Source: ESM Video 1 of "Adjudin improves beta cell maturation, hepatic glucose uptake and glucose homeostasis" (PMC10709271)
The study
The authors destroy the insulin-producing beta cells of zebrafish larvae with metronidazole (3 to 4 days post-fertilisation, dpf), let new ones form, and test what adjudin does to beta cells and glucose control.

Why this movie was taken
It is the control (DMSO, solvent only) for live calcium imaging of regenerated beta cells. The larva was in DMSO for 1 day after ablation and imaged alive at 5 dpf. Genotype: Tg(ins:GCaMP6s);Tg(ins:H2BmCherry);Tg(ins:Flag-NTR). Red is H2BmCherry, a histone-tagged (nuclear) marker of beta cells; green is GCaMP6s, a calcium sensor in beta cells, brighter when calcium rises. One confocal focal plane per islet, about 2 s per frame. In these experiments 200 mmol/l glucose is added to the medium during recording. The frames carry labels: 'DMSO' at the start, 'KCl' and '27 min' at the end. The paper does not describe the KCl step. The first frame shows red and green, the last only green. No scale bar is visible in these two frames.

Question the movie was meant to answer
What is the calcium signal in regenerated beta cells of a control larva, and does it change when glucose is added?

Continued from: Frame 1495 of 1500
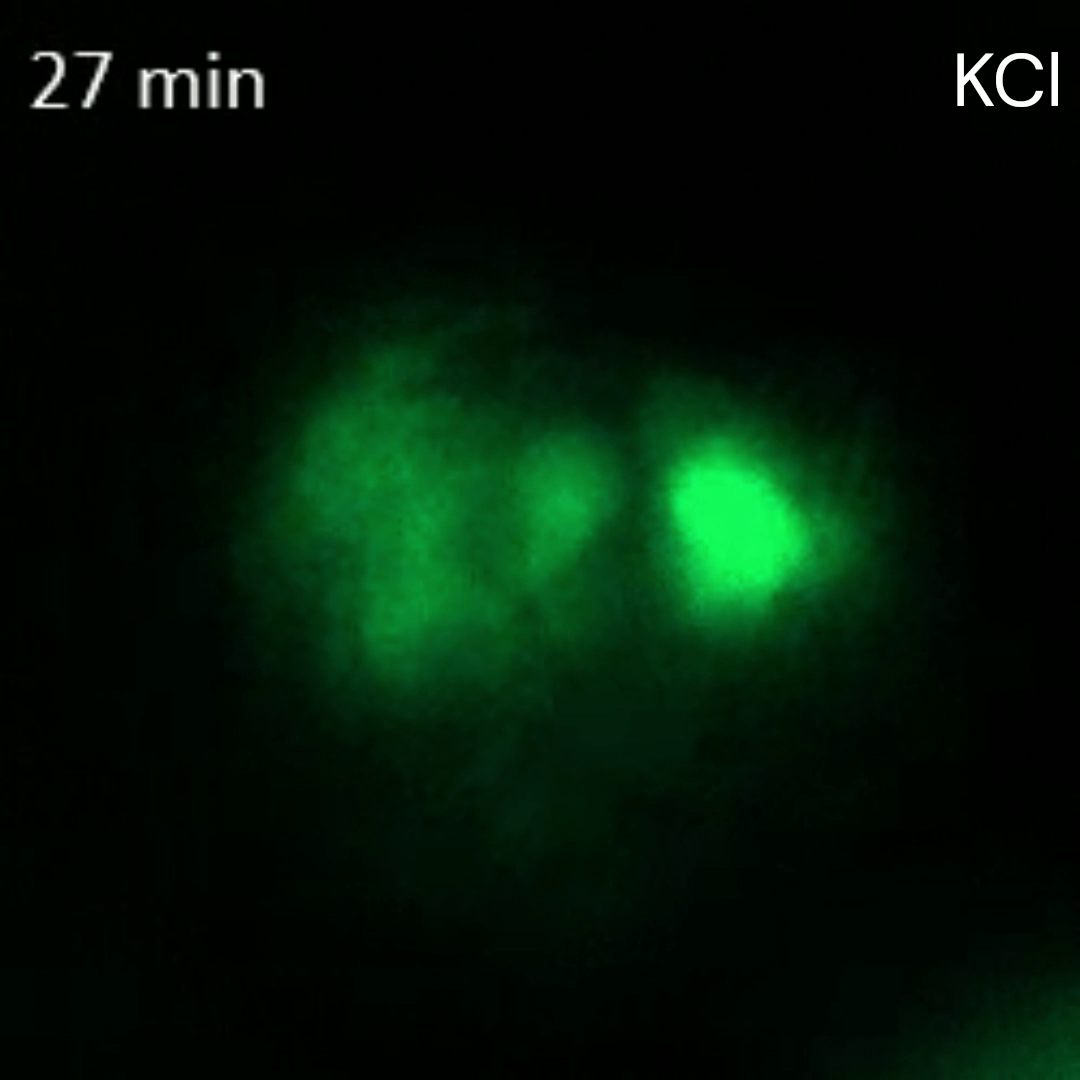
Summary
Beta cells normally turn glucose into calcium: metabolism raises ATP, KATP channels close, the membrane depolarises and calcium enters, triggering insulin release. Here the larva has a sparse, regenerating islet, with about six to eight H2BmCherry nuclei in the plane, some possibly survivors of ablation. From 0 to 9 min GCaMP6s stays low around a few of them, apart from a probable brief pulse in one right-hand cell. Glucose is labelled from 9 min; the islet briefly leaves focus and returns with the left and central cells about a quarter brighter and the right-hand cells unchanged, and no clear further rise follows by 18 min. After KCl is labelled, within the 18 min mark, the central cells step up slightly within seconds and all groups climb slowly. The right-hand cell or tight group accelerates from about 21 min and saturates the display around the turn to 23 min; the left group jumps with it, the central cell gains less. High calcium persists to 27 min, probably because depolarisation sustains entry. Islet movement explains most brightness changes around 25 to 26 min; the joint dips at 23 to 24 min and the dimming near 27 min could be partly calcium.

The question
The movie answers this partly. Calcium is low and fairly steady in the visible regenerated beta cells before glucose (frames 151 to 574), and no clear glucose response appears over nearly ten minutes (frames 577 to 1063). The left and central step after frame 595 could be a modest response, but it coincides with loss and recovery of focus. Images are about seven seconds apart by the clock, while isolated larval islets can oscillate five to six times a minute in glucose (PMC6300091), so fast pulses could be blurred or missed. The strong KCl response (frames 1285 to 1495) shows that at least the right-hand cells had working sensor and could raise calcium. It does not show that glucose reached them; in other larvae indirect glucose delivery excited only 5 to 30 percent of cells (PMC6300091). One larva and one plane cannot establish how control islets usually behave, or what adjudin does.

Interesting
1. The brightest, two-lobed H2BmCherry nucleus has no clear GCaMP6s signal beside it until about 24 min, when a faint, diffuse haze grows where it lay. The cell could be a late or weak responder out of plane, a damaged survivor, or lack the sensor, with the haze coming from light scattered by its neighbours. Confidence is low, because the nuclear marker appears only at the start. Two-channel volume imaging with a cell-death marker and lineage label would help.

2. The first small rise comes within seconds of the KCl label, but the right-hand signal saturates only a little over four minutes after it. In the paper's two other movies, of larvae given adjudin, the summed signal peaked about two and a half to three minutes after their KCl labels. Slow potassium entry is likely, but nerve input, or calcium overload if potassium stopped the heart, is possible. The delay is clear, its cause uncertain. Track heartbeat and a co-applied dye, and test calcium-channel and nerve blockers.

3. Neighbouring cells differ strongly under KCl: the right-hand signal saturates while the central cell, even when sharp, stays weaker. They may differ in maturity, channels or sensor amount. Confidence is moderate for the difference, low for cause. Ratio GCaMP6s to a co-expressed cytoplasmic reference, then stain for maturity markers.

